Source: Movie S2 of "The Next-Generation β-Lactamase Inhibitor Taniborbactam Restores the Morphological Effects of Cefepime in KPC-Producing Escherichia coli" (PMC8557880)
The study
The authors use live time-lapse microscopy to examine the shape, growth and division of E. coli CDC-0001, a strain producing the KPC-3 carbapenemase, during exposure to the β-lactam cefepime, to taniborbactam, or to both. Cefepime binds penicillin-binding proteins, mainly PBP3, which is needed to build the septal cell wall; KPC-3 can hydrolyse cefepime.

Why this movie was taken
It is a control series with cefepime alone, no taniborbactam. Three panels show separate samples: 4 µg/mL (left), 8 µg/mL (middle) and 16 µg/mL (right). Log-phase cells were placed under a 1% nutrient agarose pad containing the same drug concentration and filmed at room temperature by phase microscopy with a ×40 objective. There is no fluorescent marker. Images were taken every 3 min; the printed clock (h:min) runs from 00:00 to 08:00. No scale bar is visible in the frames supplied.

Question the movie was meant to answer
How do the growth, division and shape of these cells behave over time at each cefepime concentration, and do the three concentrations differ?

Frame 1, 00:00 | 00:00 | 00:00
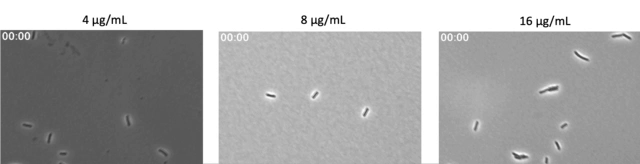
Each E. coli cell is a rod held in shape by a peptidoglycan wall that it must keep cutting open and rebuilding to grow. PBP2 and its partners extend the side wall. At midcell, the FtsZ-organised divisome uses PBP3 to build the septum that splits the rod in two. Cefepime enters the periplasm through porins and acylates mainly PBP3, so a cell that loses this race typically keeps elongating without dividing, and may later bulge and lyse. KPC-3 works in the same compartment, hydrolysing cefepime before it reaches its target. The movie tests whether the enzyme keeps enough PBP3 free at 4, 8 and 16 µg/mL, with no taniborbactam to protect the drug.

At time zero the wall looks intact in all three samples: most cells are short, phase-dark rods, as expected of log-phase cells with dense cytoplasm, and the three founders at 8 µg/mL are all short, separate and without a bulge. At 16 µg/mL one single rod is longer and bent, and others lie end to end or staggered side by side. These are probably cells close to division or recently divided, though brief drug exposure before filming could contribute. One frame cannot show growth, so inhibition remains undecided, and these starting differences must be remembered when comparing doses.

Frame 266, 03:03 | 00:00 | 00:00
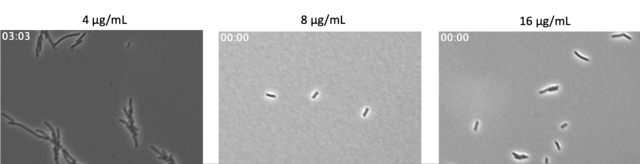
At 4 µg/mL the cells are growing and dividing, so enough PBP3 must be escaping cefepime to close septa. Side-wall synthesis runs first: most founders roughly double in the first hour, and by 01:30 some have about tripled, slightly kinked. The earliest septum is seen in one founder as a pale cleft at midcell by about 00:42, and its halves are offset by 01:00. The others follow from about 01:40, bending at sharp joints before their pieces slide alongside one another. One splits at its middle and then at its quarter points within about half an hour, giving about four cells from one long founder. By 03:03 single founders have become small clusters.

A continuous filament would bend smoothly, so the clefts, joints and overlap show separated daughters pushing past each other under the agarose. KPC-3 is probably hydrolysing cefepime fast enough, though reaching three times the starting length before separating could reflect a mild division delay or daughters that stay end to end. No bulging or lysis is evident.

The 8 and 16 µg/mL sequences still read 00:00, so their unchanged cells are not evidence of inhibition.

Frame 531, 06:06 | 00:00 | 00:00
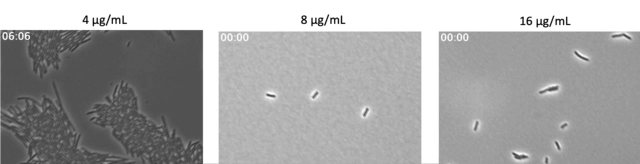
At 4 µg/mL the cells keep turning growth into division, and the small clusters become packed microcolonies by 06:06. The colonies gain more area in each successive half hour, as expected when most daughters themselves divide. Many separate short rods, visible at the frayed edges and in the packed interior, strengthen the case for working septation and weaken the idea of a general division block. The growing rods push one another outward and align side by side under the agarose, and two neighbouring clusters merge by about 05:00.

A few cells are exceptions. On one colony a smooth, curved rod several times its neighbours' length projects from 04:33 onward, and a straight one on the opposite flank lengthens from about 05:00 to 06:06. They could be filaments whose PBP3 is partly inhibited, or unresolved end-to-end chains. No bulging or lysis is evident. KPC-3 is probably clearing cefepime, and denser colonies may lower the local drug further.

The 8 and 16 µg/mL sequences still read 00:00, so the doses cannot yet be compared.

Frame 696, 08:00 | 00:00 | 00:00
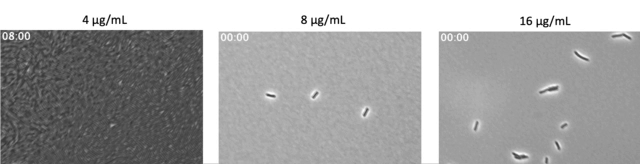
At 4 µg/mL the population grows to confluence, so neither wall growth nor division has been stopped over eight hours of cefepime. Expanding colonies meet between 06:27 and 07:03, leave one small gap at 07:24 and close it by 07:33. Short rods still dominate their edges as they merge, consistent with PBP3 continuing to build septa while KPC-3 probably degrades the drug. Once the layer is closed, covered area no longer reports growth. The coarser, overlapping texture that spreads from one side between about 07:40 and 08:00 is probably cells being squeezed into a second layer, though a focus change could contribute.

The long straight rod noted earlier develops a joint near its tip at 06:12, and by 06:27 the short end piece lies offset beside the rest. It therefore does divide, near one end, favouring delayed separation or a chain over a lasting filament. Another long, smooth cell remains inside the colony until at least 07:33, so occasional partial PBP3 inhibition is possible. No bulging or widespread lysis is evident.

The 8 and 16 µg/mL sequences have still not started.

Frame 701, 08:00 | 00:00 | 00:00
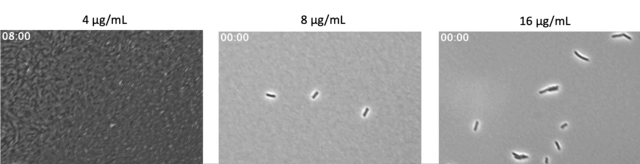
No biological time passes here: the 4 µg/mL clock stays at 08:00, the other two stay at 00:00, and no cell grows, divides or changes shape. The confluent 4 µg/mL layer is simply held at its endpoint, so its stillness does not mean the cells have stopped growing. The unchanged rods at 8 and 16 µg/mL likewise say nothing about inhibition.

The still does give a clear baseline for 8 µg/mL. Its three founders are short, phase-dark rods of nearly even width, so their walls look intact and none has begun to filament or bulge. One is slightly bent near its middle, which could be an early division site or just a curved cell; one still image cannot tell. If KPC-3 also keeps PBP3 working at this dose, these rods should lengthen and then separate into short daughters. If cefepime wins, they should lengthen without dividing.

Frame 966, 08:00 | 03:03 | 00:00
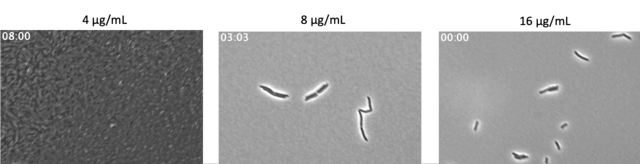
At 8 µg/mL all three founders both lengthen and divide, so enough PBP3 is escaping cefepime to build septa at this dose too. The bent founder kinks at its middle by 00:33, and by 01:03 its halves are offset, supporting the earlier guess of an early division site. Those daughters slide side by side and keep elongating as a pair. The middle founder does the same slightly later, offset by about 01:35, and a gap across its cluster by 03:03 suggests a second round of division.

The third founder septates on much the same schedule: a pale cleft appears at its midpoint by about 01:10 and deepens by 01:40. Its daughters, however, stay end to end in one curved line several times the founder's length, until this folds at two sharp joints by 03:03, when a further kink marks the lower limb. So the line is a chain of daughters rather than a filament; what comes late is their sliding apart, not clearly their septation. No bulging or lysis is evident. KPC-3 is probably still degrading cefepime fast enough, with no clear slowing relative to 4 µg/mL, but three founders are few. The 16 µg/mL sequence has not started.

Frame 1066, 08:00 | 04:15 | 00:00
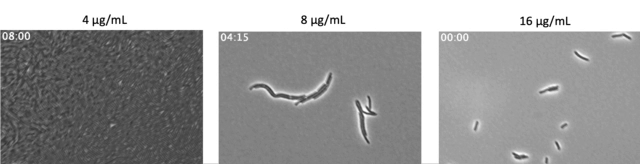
At 8 µg/mL the cells keep building both side wall and septa, so PBP3 is still not shut down after four hours. The third lineage divides again: its lower limb, already kinked at 03:03, becomes offset near the middle by 03:30, and the pieces then slide alongside each other, making the limb thicker by 04:15, while the upper pieces cross as separate rods. This confirms a chain of daughters. In the middle cluster, the rods on either side of the 03:03 gap push past each other and overlap, supporting a second division there.

The left-hand cluster nearly doubles in span and meets its neighbour by about 04:03. A break appears in its nearer arm by 04:15, probably a new division, but its outer arm, a side-by-side pair of cells, stays long and smoothly curved, so septation there may lag behind elongation. No bulging or lysis is evident, consistent with KPC-3 still protecting PBP3. The 16 µg/mL sequence has not started.

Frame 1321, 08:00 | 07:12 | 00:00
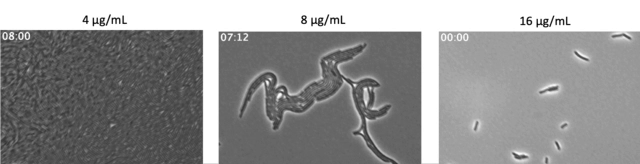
At 8 µg/mL the cells keep elongating and dividing past seven hours, so cefepime still has not shut down PBP3. The smooth outer arm suspected of lagging breaks into offset pieces by 04:45, which slide together into a thicker bundle by 05:15; its septation was at most delayed. The middle cluster goes from one or two rods across to a band several rods wide by 06:12, with stepped edges marking separate cell ends.

Growth along the rods' shared axis then outpaces the room to slide. The outer bundle arches and folds, a thin linking strand buckles into a loop by 07:12, and the third lineage curls and throws out a sharp kink before touching its neighbour. The bright spaces are probably gaps between buckled rods, since no bulging or ghost cells appear.

These ribbons differ from the compact colonies at 4 µg/mL. Longer cells or slower separation from mild PBP3 inhibition could explain that, but so could founder geometry. The 16 µg/mL sequence has not started.

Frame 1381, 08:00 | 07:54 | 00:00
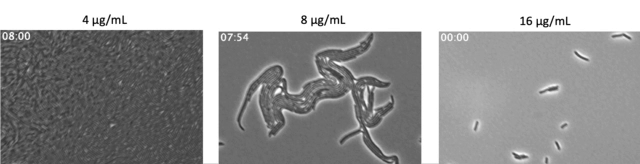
At 8 µg/mL the cells keep adding side wall through 07:54, and this growth now folds the colonies as well as widening them. Inside the middle band, the nearly parallel rods become wavy and open bright gaps, while the band's shoulder bends into a tight fold. Rods growing along a shared axis probably build up compression and buckle. The notch in the band's edge closes by about 07:33 as cells on either side press together, and the shoulder pushes further against the strand of the third lineage that it already touched.

Septation also continues: a stepped cell end emerges beside that strand from 07:39. The side kink, already open at a free pole by 07:12, extends into a smooth arm a little over twice its earlier length. Neighbours may be pushing it out as well as its own elongation, and it may be slow to divide. A darker rod lengthening within the fold could be overlapping its neighbours. No bulging or ghost cells appear, consistent with KPC-3 still sparing enough PBP3. Whether growth is slowing cannot be judged, because cells overlap in the folds and extend out of view. The 16 µg/mL sequence has not started.

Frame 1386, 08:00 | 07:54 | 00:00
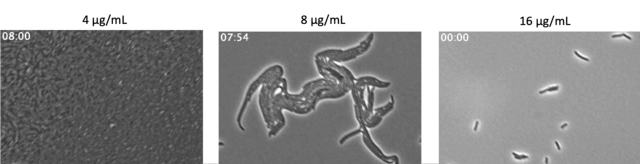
Almost no time passes here: the clocks read 08:00, 07:54 and 00:00 at both ends of the interval, and no cell visibly grows, divides or changes shape. The 8 µg/mL sequence has not reached its end, so the stillness of its colonies reflects a repeated time point and does not mean cefepime has finally arrested them. Their cells remain phase-dark and rod-shaped, without ghosts or bulges, which fits walls that are still intact. They have not filled the field as the 4 µg/mL cells have, but this alone does not prove slower growth, because the number and placement of founders also set how much area is covered.

The 16 µg/mL cells, still at time zero, give the baseline for the last test. Several are short, straight single rods, while others are bent or grouped end to end or side by side. The isolated short rods will be the cleanest test: separated daughters would mean PBP3 still works, whereas smooth elongation without separation would suggest that cefepime is outpacing KPC-3.

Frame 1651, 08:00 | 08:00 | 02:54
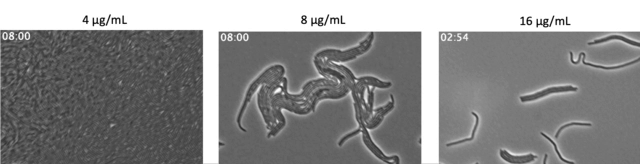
At 16 µg/mL the cells keep building side wall, but the isolated rods show no clear separation into daughters, the first strong sign that cefepime is outpacing KPC-3 at the septum. These rods reach about four times their starting size by 02:54, still one cell wide, and the longer upper rod about five times before it leaves view. They gain more length in each successive half hour, as expected when new wall is inserted all along a growing cell.

The only separations come early, among cells already jointed or staggered at time zero: the end-to-end pair at the edge is offset by about 00:20 and slides side by side by 01:00, and the central rods slide past one another until they align by about 01:45. Septa already closed or closing at the start would explain this. Afterwards both groups lengthen as parallel bundles without visible new cell ends along their flanks.

One end of the upper filament ripples by 02:15 and folds into tight, smooth U-bends by 02:54, suggesting a continuous cell buckling against a held tip. PBP3 is probably acylated while PBP2-dependent elongation continues. One isolated rod bends at a sharp, slightly pale joint from about 02:00, however, so an occasional septum remains possible. No lysis is evident.

The 8 µg/mL sequence runs its last minutes and holds at 08:00.

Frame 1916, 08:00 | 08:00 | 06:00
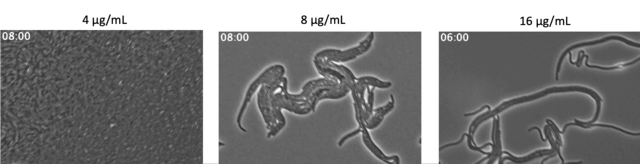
At 16 µg/mL the cells elongate with little sign of separation, so side-wall synthesis outlasts septation, but one wall now begins to give way. The filament with the U-bends develops a bright local swelling partway along, first hinted at about 04:15, clear by 04:50 and still there at 06:00. In cephalexin-treated E. coli such bulges form where the cell wall has a defect and precede lysis [PMC8372035]; here a failed division site is a guess.

The central bundle nearly doubles in length between 02:54 and 03:54 and needs about two hours more to double again, with members parallel and only a stepped end or two, at its outer bend from about 05:00. That favours long filaments over chains, though fine septa would not resolve here. The free tip of the arched filaments above advances until about 05:00 and then stays in place to 06:00. Together these suggest that elongation is slowing, although obstruction could also hold tips back.

The filaments bend where neighbours obstruct them. One end of the central bundle meets the hooked filament by 05:00 and turns along it, while the other curls over onto another filament. A lower bundle presses against it and splays, and crossing cells below buckle into a tangle. No cell has lysed. KPC-3 has not visibly restored division.

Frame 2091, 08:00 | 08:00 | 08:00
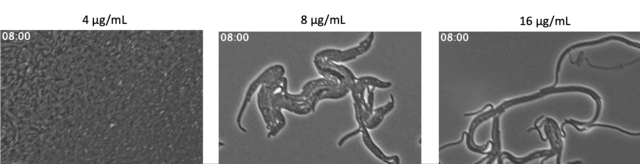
At 16 µg/mL one filament's wall finally fails: the swelling on the cell with the U-bends brightens further to 06:27, and within one frame interval, by 06:30, the whole visible filament loses its dense cytoplasm and remains as a pale, shaped ghost with debris at the swollen spot. Turgor probably ruptured the membrane where the wall was defective. The filament empties on both sides of the swelling at once, which favours one continuous cytoplasm without closed septa. The swelling had persisted for about an hour and a half, whereas cephalexin-treated E. coli swell for minutes before bursting [PMC8372035], so this wall failed slowly.

Lysis is not general. The arched neighbour stays dark and, after standing still until about 06:30, its tip advances again, reaching the central bundle by 07:00 and running along it by 08:00. Other tips also push out: one from the tangle below grows into a hook, and another emerges from the lower bundle onto the central one. Elongation therefore continues in survivors, if modestly. The hook sharpens into an angular elbow by about 07:50, which could be a rare late septum or a kink.

Thus the cells divide at 4 µg/mL, divide into folded ribbons at 8, and mainly filament at 16, where KPC-3 probably leaves PBP3 underprotected.

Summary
*E. coli* lengthens by inserting side wall and divides by building a PBP3-dependent septum. Cefepime acylates mainly PBP3, while KPC-3 hydrolyses the drug in the periplasm, so division depends on which wins. At 4 µg/mL, rods lengthen two- to threefold, then separate and slide past each other, one founder by 01:00 and others from about 01:40. They form packed microcolonies of mostly short rods by 06:06 and close into a confluent layer by 07:33. At 8 µg/mL, all three founders divide between about 01:00 and 01:40, but one keeps its daughters end to end, and the cells form long ribbons that buckle and fold through 08:00. At 16 µg/mL, cells already grouped at the start slide apart early; isolated rods then reach about four times their starting size by 02:54 without clear separation and become long, bending filaments and bundles. One filament swells from about 04:15 to 04:50 and lyses between 06:27 and 06:30; the other visible filaments stay dark. Elongation therefore outlasts division, as expected if PBP3 is inhibited before the side-wall enzymes.

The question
The movie partly answers the question. The doses clearly differ in shape and division: short dividing rods at 4 µg/mL (06:06, 07:33), dividing but ribbon-forming cells at 8 (04:15, 07:54), and mainly filaments at 16 (02:54 to 08:00), with one lysis. Growth continues at all three, so 4 and 8 µg/mL do not stop proliferation, while 16 strongly impairs division without stopping elongation; at 16, some tips stand still between about 05:00 and 06:30 and then advance again. Early enlargement is similar at 8 and 16 (about fivefold and fourfold in three hours), but later rates cannot be ranked, because founders are few, cells overlap or leave view, and there is no scale bar. Fine septa do not resolve, so rare divisions at 16 remain possible. KPC-3 activity and PBP3 occupancy are inferred. No drug-free sample is shown; in the companion movie with taniborbactam alone, the same strain divides into compact colonies at all three doses, so filaments and ribbons are not usual under these pads.

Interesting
1. At 16 µg/mL, only cells already jointed or staggered at time zero separate, within about 1 h 45 min, and isolated rods then filament. Cefepime may block new septa while letting advanced ones close; simple sliding of cells already divided is the alternative. Confidence: moderate for the pattern, low for the cause. Test: label FtsZ and membrane before adding drug, and score which septal stages finish.

2. At 16 µg/mL, one filament carries a bright swelling for about an hour and a half and then lyses within 3 min while neighbours survive. Similar swellings and ghosts appear in the companion movie with cefepime plus taniborbactam. Failure may start at a blocked division site, and cells may differ in KPC-3 level. Confidence: high for the lysis, low for the explanation. Test: combine an FtsZ reporter and a KPC-3 reporter with a dye that enters dead cells, and follow many filaments.

3. Colonies at 8 µg/mL buckle into ribbons, unlike the compact ones at 4. Longer cells or daughters that stay end to end could align growth and build compression. Cells pre-treated with taniborbactam before 4 µg/mL cefepime also form ribbons in a companion movie, which fits partial PBP3 inhibition, while taniborbactam alone gives compact colonies even from few founders. Confidence: moderate, as founder geometry could still contribute. Test: compare many single-founder colonies across doses, measuring cell length and alignment.

